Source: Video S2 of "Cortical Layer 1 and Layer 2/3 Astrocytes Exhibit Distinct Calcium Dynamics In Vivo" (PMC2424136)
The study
The authors use two-photon microscopy in urethane-anaesthetised male Sprague-Dawley rats (4-6 weeks old) to record astrocyte calcium in layer 1 and layer 2/3 of the somatosensory cortex without sensory stimulation, and test whether it depends on layer or on background neural activity.

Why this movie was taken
It is the example recording for layer 2/3, 192 µm below the brain surface (pia); Video S1 is the layer 1 counterpart. Green is Oregon Green 488 BAPTA-1, a calcium dye loaded into both neurons and astrocytes, brighter when calcium rises. Red is Sulforhodamine 101, an astrocyte marker, so astrocytes look red to yellow; green cells without red are presumed neurons. Single panel, one imaging plane, about 320 × 320 µm. Imaging was at 0.5 Hz for 30 min; the file has 241 frames, so shown frames are about 7.4 s apart. The clock is printed at top right; scale bar 100 µm.

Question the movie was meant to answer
Without any applied stimulus, does the calcium signal change over 30 min in layer 2/3, and if so in which cells, when and for how long?

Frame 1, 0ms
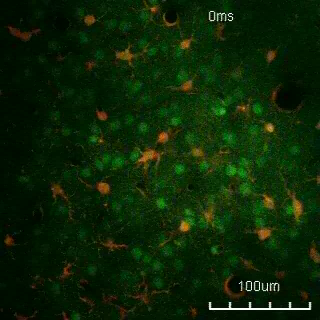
This is layer 2/3 of the living somatosensory cortex, where neurons, astrocytes and blood vessels share one tissue. The round cell bodies carrying only OGB-1 are presumed neurons. The SR101-positive cells are astrocytes, with small bodies and branching processes, and some SR101-labelled processes curve around dark vessel lumens as endfeet.

From other work, neuronal calcium enters largely through voltage-gated channels during spiking and decays within about a second, so sampling every few seconds would miss most of it. Astrocytes signal mainly by releasing calcium from the endoplasmic reticulum through IP3 receptors, often downstream of transmitter receptors, and their somatic rises last seconds to tens of seconds, slow enough to follow here. With no stimulus applied, the experiment asks whether such rises arise spontaneously, in which cells, and whether neighbours rise together.

At the start, most astrocytes show SR101 dominating over OGB-1, consistent with resting calcium. A few, including a compact cell near the large vessel, have relatively more OGB-1 signal. That could mean raised calcium or simply better dye loading, since the dye is visibly uneven, strongest in the central tissue and weak at the margins. One frame cannot separate these, so each cell must be judged against its own later signal.

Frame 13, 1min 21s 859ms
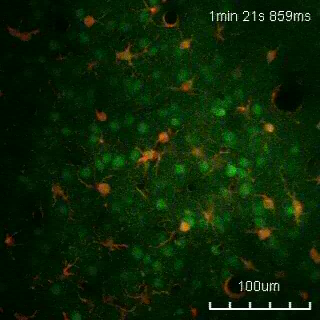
The astrocytes stay near rest through this first 82 seconds: no SR101-positive cell body shows a clear, sustained rise in OGB-1, and no group of neighbours brightens together. The branched astrocyte in the middle of the tissue holds its OGB-1 signal to within a few percent, so it shows no sign of a calcium rise.

The compact astrocyte near the large vessel keeps its relatively high OGB-1 signal throughout. Somatic rises usually fade within tens of seconds, so heavier dye loading or a steadily higher resting level now seems more likely than a brief event caught at the start.

Most presumed neurons also hold nearly constant brightness. That does not mean they are silent, because calcium from brief spiking would mostly be missed at this sampling. In one adjacent pair right of centre, one cell gains about a tenth and its partner loses slightly less, but fine astrocyte processes nearby also become clearer, so a slight focal shift could explain both.

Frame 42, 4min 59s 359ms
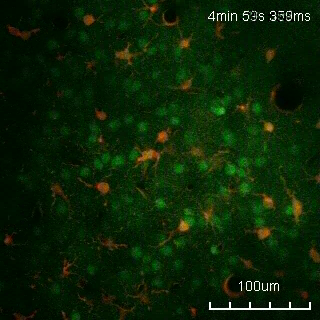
One astrocyte beside the small round vessel near the tissue's upper edge produces the first clear spontaneous calcium rise. Its cell body flickers up by about a quarter at 3 min, then climbs from 3 min 30 s, carries some 60% more OGB-1 at 3 min 37 s to 3 min 45 s while SR101 barely changes, and stays raised until 4 min 14 s. The endfoot around the adjacent lumen brightens by about half from 4 min, roughly 20 seconds after the body, and recovers by 4 min 37 s. This order suggests that calcium release spread from the body into the endfoot, probably through IP3-dependent stores. A thin curved process from this cell reaches the endfoot, but so does one from the astrocyte below, so ownership is uncertain. The lumen keeps its width.

The event stays local: the astrocyte below and the branched one in the middle hold their resting balance. The presumed neurons show no matching change, but brief spiking would be missed. The brighter cell of the adjacent pair right of centre slowly loses OGB-1 signal, which fits falling resting calcium or tissue drift rather than single bursts.

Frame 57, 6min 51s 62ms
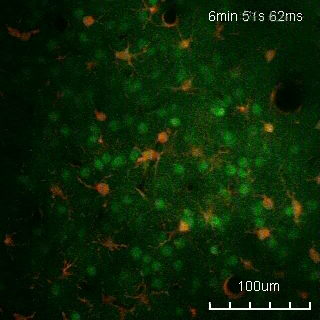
The astrocytes return to quiet after the isolated event: over these 112 seconds no SR101-positive cell body shows a clear, sustained gain in OGB-1, and the astrocyte and endfoot beside the small upper vessel do not repeat their rise. If this pattern holds, spontaneous somatic calcium release is sparse here, with minutes of rest between events. The branched astrocyte among the neurons in the lower right-central tissue shows its fine processes more clearly near 6 min 15 s, but its body does not stay brighter, so a small focal shift explains this as well as calcium.

The compact astrocyte near the large vessel still holds its high OGB-1 signal, further favouring heavier loading or a high resting level over a brief event.

At 6 min 51 s the neural tissue shows its first clear flash. One presumed neuron touching that branched astrocyte gains about 40%, another above the centre gains nearly 30%, and neuropil OGB-1 rises several percent across the upper and middle tissue. A burst of population firing would do this, with axons and dendrites filling the neuropil signal, although a change of focal plane may add to the first neuron's gain. The astrocytes themselves show no matching rise.

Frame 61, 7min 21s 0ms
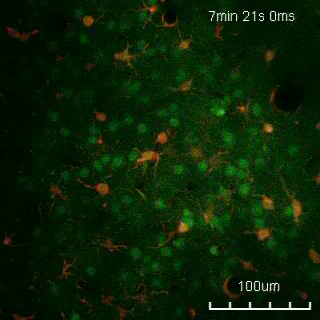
The neuropil, rather than the astrocytes, is active in these 30 seconds. OGB-1 signal rises by about 6% across the central tissue at 7 min 6 s and stays up at 7 min 13 s, most strongly in the lower half, where it gains about a tenth, while most astrocyte bodies there keep their SR101 and OGB-1 nearly unchanged. A bout of synchronised activity in axons and dendrites is the likeliest cause. The drop at 7 min 21 s is mainly the end of this gain, with a small dip below the earlier level that image quality may add to.

The presumed neuron above the centre of the tissue is back to its earlier brightness by 6 min 59 s, fast enough for calcium from a spike burst being cleared by pumps and exchangers. The one touching the lower branched astrocyte fades more slowly and remains above its earlier level, and tissue movement may contribute: from about 7 min 21 s several astrocytes lose SR101 signal while others gain it, so the tissue is beginning to shift through the focal plane.

No SR101-positive cell body, including the one beside the small upper vessel, gains and holds OGB-1, so no astrocyte response to the neuropil activity is visible.

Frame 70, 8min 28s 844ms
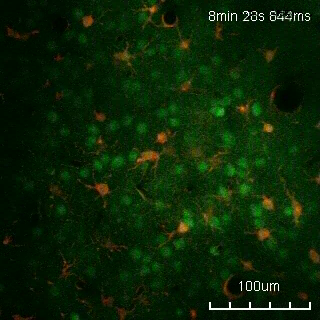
The astrocytes remain at rest for another 68 seconds: no SR101-positive cell body gains OGB-1 and keeps it independently of movement. The quiet spell since the event beside the small upper vessel now exceeds three minutes, which suggests that spontaneous store release large enough to fill a cell body is infrequent here. The astrocyte next to that vessel slowly gains both OGB-1 and SR101, while the astrocyte below it and several at the left and lower margins lose both. Axial tissue movement explains this opposite pattern better than a second calcium rise.

The neuropil signal recovers by 7 min 44 s, dips again at 7 min 58 s, and recovers once more. Swings of a few percent like these fit waxing and waning population activity, though image quality could contribute.

Among presumed neurons, the one beside the small astrocyte near the large vessel looks brighter at 8 min 28 s, possibly residual calcium from spiking. Another, below the centre, is dimmer as fine processes emerge around it, which fits the same movement through the focal plane. Neither is accompanied by a clear rise in a neighbouring astrocyte.

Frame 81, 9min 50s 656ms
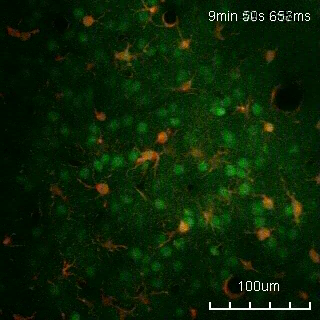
Two astrocytes produce brief, separate calcium rises in these 82 seconds. The astrocyte beside the small upper vessel gains over a third in OGB-1 at 8 min 59 s while its SR101 holds, and is back by 9 min 7 s; the vessel endfoot does not join. The large branched astrocyte to its left gains about a third at 9 min 36 s, again without a matching SR101 change, and is back by 9 min 43 s. Each is seen at only one time point, so a short store release lasting no more than about 15 seconds is likely, well below the length of the first event.

Neuropil OGB-1 also rises by about 4% to 6% at 8 min 59 s and at 9 min 36 s, more than it rises around the flanking frames. Population firing could therefore have helped trigger the astrocytes, but two coincidences do not establish that.

The other astrocytes show no rise. Many still lie a little out of their starting plane, with less SR101 than before. The presumed neuron beside the small astrocyte near the large vessel is dimmer by 9 min 50 s, while its brighter neighbour on the other side of that astrocyte remains bright, which fits heavy loading or high resting calcium better than one spike burst.

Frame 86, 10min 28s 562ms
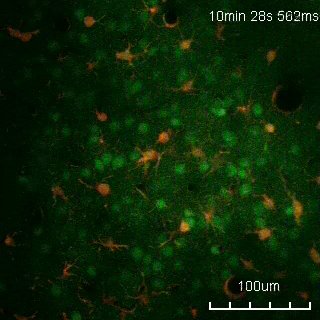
The astrocytes show no new calcium rise in these 38 seconds. The large branched astrocyte to the left of the small upper vessel holds its OGB-1 signal steady while its SR101 recovers by several percent, so its more SR101-dominated look at 10 min 28 s is not the end of a slow calcium release.

The tissue is settling back into its starting focal plane. SR101 returns together in astrocytes spread across the tissue, including the branched one among the lower right-central neurons, which becomes sharper. A shift shared by distant cells points to tissue movement rather than to calcium.

One presumed neuron below the centre, a little left of that astrocyte, is brighter at 10 min 28 s. It had dimmed when the tissue moved and now regains roughly its earlier level, so its return to the plane explains the gain better than a spike burst. Most neurons around it hold steady.

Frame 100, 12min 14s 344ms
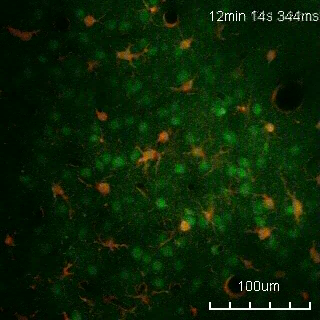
The astrocyte beside the small upper vessel produces another calcium rise. Its body gains about 40% in OGB-1 at 11 min 28 s with no gain in SR101, is still raised at 11 min 35 s, and is back near rest by 11 min 50 s. Roughly 15 to 20 seconds fits a short store release and reuptake. The vessel endfoot does not brighten, so this release apparently stayed in the body and its nearest processes.

The other astrocytes hold their balance. The large branched one to the left shows no clear rise, and the compact astrocyte below the centre keeps its high OGB-1 signal within a few percent, as expected for heavy loading or high resting calcium. Near the left margin an astrocyte shows a longer process together with more SR101, which fits slow tissue movement through focus.

The presumed neuron below the centre that looked brighter at 10 min 28 s stays at that level throughout, close to its brightness at the start of the recording, so it had simply returned to the focal plane.

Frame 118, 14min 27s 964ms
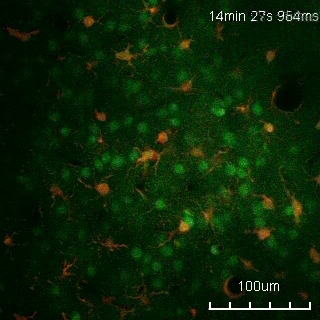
The astrocyte beside the small upper vessel rises again, now with its endfoot. Its body gains OGB-1 from 12 min 28 s, peaks about 45% above rest at 12 min 36 s, and is back by 13 min 5 s. The endfoot around the lumen brightens by about 40% from 12 min 43 s to 12 min 58 s and recovers by 13 min 13 s. The endfoot follows the body by about 15 seconds, as in the first event, and the lumen keeps its width. Coming about a minute after this cell's previous rise, the repeat suggests that it is prone to store release, and the longer release is the one that reaches the endfoot.

The process between the endfoot and the astrocyte below gains only slightly, and that lower body does not clearly follow. The large branched astrocyte to the left ends unchanged. The compact astrocyte below the centre keeps its high signal.

At 14 min 28 s, presumed neurons touching that compact astrocyte are slightly brighter, by less than a tenth. Recent spiking is possible, but nearby astrocyte processes fade together, so slight movement through focus could also explain it.

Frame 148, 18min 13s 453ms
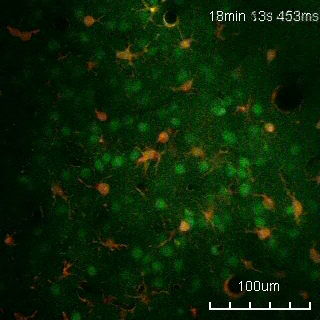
The astrocyte beside the small upper vessel enters its most sustained calcium rise. It first makes a short one: the body gains about a third at 15 min 21 s to 15 min 28 s and falls back by 15 min 36 s, with no endfoot response. Then the body climbs from 17 min 34 s to about 60% above rest and is still there at 18 min 13 s. The endfoot steps up by about half at 17 min 49 s, some 15 seconds after the body, and holds. Movement through focus should not shift the dye balance this strongly in one place, so store release spreading through the arbor is likely. The body again leads the endfoot, and the lumen does not clearly change diameter.

The thin process linking this endfoot to the astrocyte below gains about a fifth from 17 min 57 s onward, and that lower body gains about a tenth. A second cell may therefore own part of the endfoot or be joining in.

Most other astrocytes stay at rest. The presumed neurons touching the compact astrocyte below the centre change little, and no neuronal group visibly brightens with the rise; brief spiking could still be missed.

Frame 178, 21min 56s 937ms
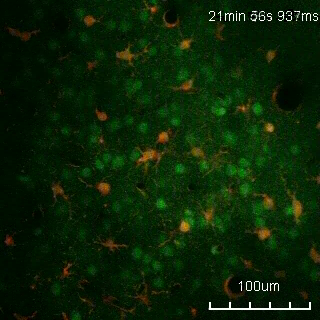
A second astrocyte now fires strongly while the first recovers. The astrocyte below the small upper vessel, about 48 µm from the first cell body, gains slowly from 18 min 35 s, then jumps at 18 min 57 s to about 75% more OGB-1 than at rest, with far less change in SR101. It holds until 19 min 12 s and is back by 19 min 27 s. Its peak comes about 80 seconds after the first body began to rise, after the endfoot and the thin process between them had already brightened. Spread through these contacts, by gap junctions or ATP, would fit this order, but a shared input reaching both cells is not excluded.

The first body stays raised until about 19 min 5 s, some 95 seconds in all, and the endfoot recovers by 19 min 27 s without a clear lumen change. The first body rises again briefly at 19 min 34 s to 19 min 49 s, without the endfoot, then drops below its earlier level. At 18 min 20 s to 18 min 50 s the large branched astrocyte and a small one farther left also gain modestly, about 15% to 20%. Astrocytes elsewhere do not, so a local group is active rather than the whole tissue.

Neuropil in the lower tissue flashes by about a tenth at 19 min 34 s, and one presumed neuron below the centre gains about 40% in that frame, probably a burst of firing.

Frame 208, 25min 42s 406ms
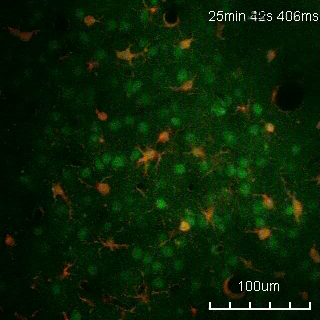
The astrocytes around the small upper vessel are back at rest: over nearly four minutes the first body, its endfoot and the astrocyte below hold their SR101-dominated balance. The long shared rise therefore left no lasting elevation in these cells. Depleted stores or IP3 receptor inactivation could impose such a pause, but this movie cannot show either.

One distant astrocyte does respond. Near the lower margin, left of centre, a branched astrocyte gains about 45% in OGB-1 at 23 min 19 s across its body and processes, with a smaller SR101 change, and is back by 23 min 26 s. A brief store release is likely, although it is seen at a single time point. No neighbour follows.

Single presumed neurons also flash. The one between the small astrocyte and the large vessel is about a third brighter at 25 min 4 s, and one close to the astrocyte below the upper vessel gains about half at 25 min 26 s; both are back at the next sample, as expected for calcium from a spike burst. The adjacent astrocytes do not respond. Elsewhere, the astrocyte in the left-central tissue shows its body and long process more clearly while its dye balance holds, which fits slow tissue drift.

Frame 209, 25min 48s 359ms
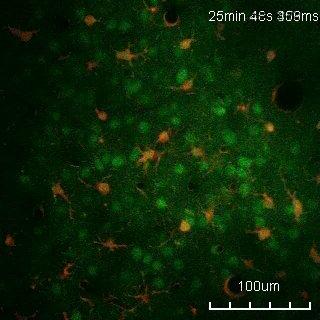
The neural tissue, rather than the astrocytes, shows the clearest change in these six seconds. Neuropil OGB-1 signal rises by about 10% across the central and right-central tissue, the largest such gain so far, and a few presumed neurons gain more, about 30% in the upper cell of a cluster right of centre and about a quarter in one just above the upper central astrocyte. Most astrocyte bodies in the same region keep their SR101 within a few percent, so a change in illumination or focus is unlikely. Work reviewed with OGB-1 imaging links spontaneous neuropil signal in rat layer 2/3 to the electrocorticogram and to presynaptic axonal activity (PMC5519560), so a burst of synchronised population firing is the best explanation.

The gain is strongest in a broad band at middle depth of the scanned area and weak above and below it. Because the plane is scanned line by line, such a band could mean that the burst lasted only part of one scan.

The astrocytes hold their resting balance, including the one beside the small upper vessel. The small astrocyte right of the central branched one gains only a few percent, no more than the neuropil around it. A delayed astrocyte response would need later frames.

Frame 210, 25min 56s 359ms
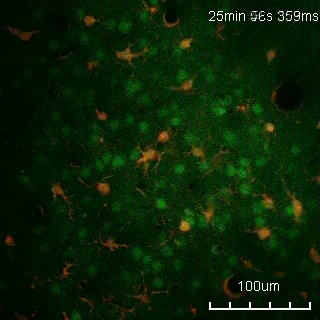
The brief gain in the neural tissue reverses within eight seconds. Neuropil OGB-1 signal falls back nearly to its earlier level, and the presumed neuron above the upper central astrocyte and the upper cell of the right-of-centre cluster both return to where they were, while most other neurons hold steady. Calcium cleared after a burst of population firing would fall this fast. Astrocyte SR101 barely changes through the gain and the loss, so a focal shift explains little of it, although firing itself was not recorded.

No astrocyte response follows yet. The one beside the small upper vessel and most others keep their SR101-dominated balance. The small astrocyte right of the central branched one stays relatively rich in OGB-1 even as the neuropil around it dims, so neuropil signal alone does not account for it. Its signal does not build, though, so a high resting level or heavier loading is as likely as slow store release.

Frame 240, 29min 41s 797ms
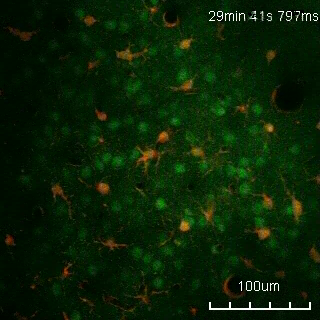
The astrocytes make two brief calcium rises before the recording ends. The one beside the small upper vessel gains about 40% at 28 min 19 s and fades over the next two samples, without its endfoot. The branched astrocyte in the middle, quiet until now, gains about 60% at 28 min 41 s across its body and processes, with a much smaller SR101 change, and is back by 28 min 55 s. Short store releases of this kind fit both, and the astrocytes around each do not follow. Neither comes soon after the neuropil burst at 25 min 48 s, which has no clear delayed astrocyte response.

The neuropil flashes again by about 7% at 26 min 18 s and at 27 min 34 s, so population bursts probably recur. Single presumed neurons also change, but some of this is slow tissue drift. The small astrocyte right of the central branched one keeps its OGB-1-rich balance, which favours heavier loading or high resting calcium.

Over the half hour, calcium activity was concentrated near the small upper vessel: its astrocyte rose repeatedly, three times with the endfoot, and during the longest rise the astrocyte below fired too. A few astrocytes elsewhere made isolated brief rises, and most stayed quiet.

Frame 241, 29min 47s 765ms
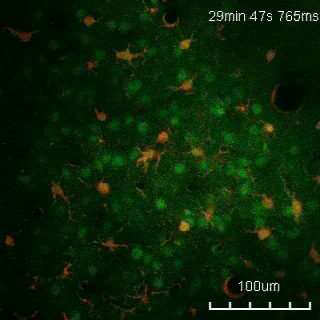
The astrocytes show no new calcium event in the last six seconds. The one beside the small upper vessel, its neighbouring endfoot and the astrocyte below keep their resting balance, and the large branched astrocyte to the left changes by no more than its usual fluctuation.

The neuropil in the central and right-central tissue gains about 4% in OGB-1, less than half the gain at 25 min 48 s, while SR101-positive cells barely change. This could reflect a brief burst of synchronised activity in axons and dendrites. The presumed neurons do not brighten as a group, however: several blur or dim, including one above the lower right astrocytes, and patchy noise rises too. A slight focal shift or image-quality change is therefore at least as likely. The recording ends before any delayed astrocyte response could be seen, so the picture stands of sparse astrocyte activity, mostly in single cells and once in a local group beside the upper vessel.

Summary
In layer 2/3, astrocytes with SR101-labelled bodies, branches and vessel endfeet lie among presumed neurons carrying only OGB-1. From other work, astrocytes release calcium slowly from the endoplasmic reticulum through IP3 receptors, and pumps then restore rest; neuronal spike calcium is mostly too brief for this sampling.

Over 30 minutes most astrocytes kept a steady OGB-1 to SR101 balance. The astrocyte beside the small upper vessel was the exception. It made three longer rises of about 45% to 65%, at 3 min 30 s to 4 min 14 s, 12 min 28 s to 12 min 58 s and 17 min 34 s to about 19 min 5 s, and each time the adjacent endfoot brightened some 15 to 20 seconds after the body. Shorter rises at 8 min 59 s, 11 min 28 s, 15 min 21 s, 19 min 34 s and 28 min 19 s stayed out of the endfoot. Late in the longest rise the astrocyte below gained about 75% (18 min 57 s to 19 min 12 s), and two other neighbours gained modestly. Elsewhere, the large branched astrocyte (9 min 36 s), one near the lower margin (23 min 19 s) and the middle branched one (28 min 41 s) rose once, briefly. Neuropil flashed by 4% to 10% many times, most strongly at 25 min 48 s, when no astrocyte clearly answered. The last frames show astrocytes at rest.

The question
Yes. Without applied stimulus, OGB-1 signal changes in layer 2/3, in a few astrocytes, in single presumed neurons and in the neuropil. Astrocyte rises lasted from a single sample (no more than about 15 seconds) to about 95 seconds. From other work in anaesthetised rats, astrocytes show spikes averaging 25 seconds and plateaus beyond 50 seconds (PMC387267), and both lengths appear here. The strongest evidence is the 17 to 19 min episode, in which dye balance shifted in a local group while distant astrocytes stayed flat; no wave crossed the tissue. Events at a single time point are less certain in length and size. Brief neuronal firing remains undersampled, the tissue moved through focus between about 7 and 10 min, and layer dependence needs Video S1.

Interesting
1. In all three longer rises the endfoot followed the body, while shorter body rises did not reach it. Release may need to last to spread that far. The lumen kept its width within what this movie can resolve, so the calcium may not reach a level that alters vessel tone. The order is fairly certain, ownership of the endfoot is not. Fast imaging of both, a single-cell fill and vessel-diameter tracking would test it.

2. Between 17 min 34 s and 18 min 57 s, calcium rose in turn in the upper body, the endfoot, the thin process and the lower body, about 48 µm away. Signalling between cells through gap junctions or ATP could explain it, and so could a shared input. The sequence is fairly certain, the cause is not. Filling one cell, then blocking connexins or purinergic receptors, would separate these.

3. Neuropil flashes appeared while astrocyte SR101 held nearly steady, so they probably report bursts of synchronised firing. A few astrocyte rises (8 min 59 s, 9 min 36 s, 19 min 34 s) fell in the same samples as flashes, but the largest flash had no clear response. Whether firing triggers these astrocytes is a guess; field-potential recording with blockade of spiking would test it.

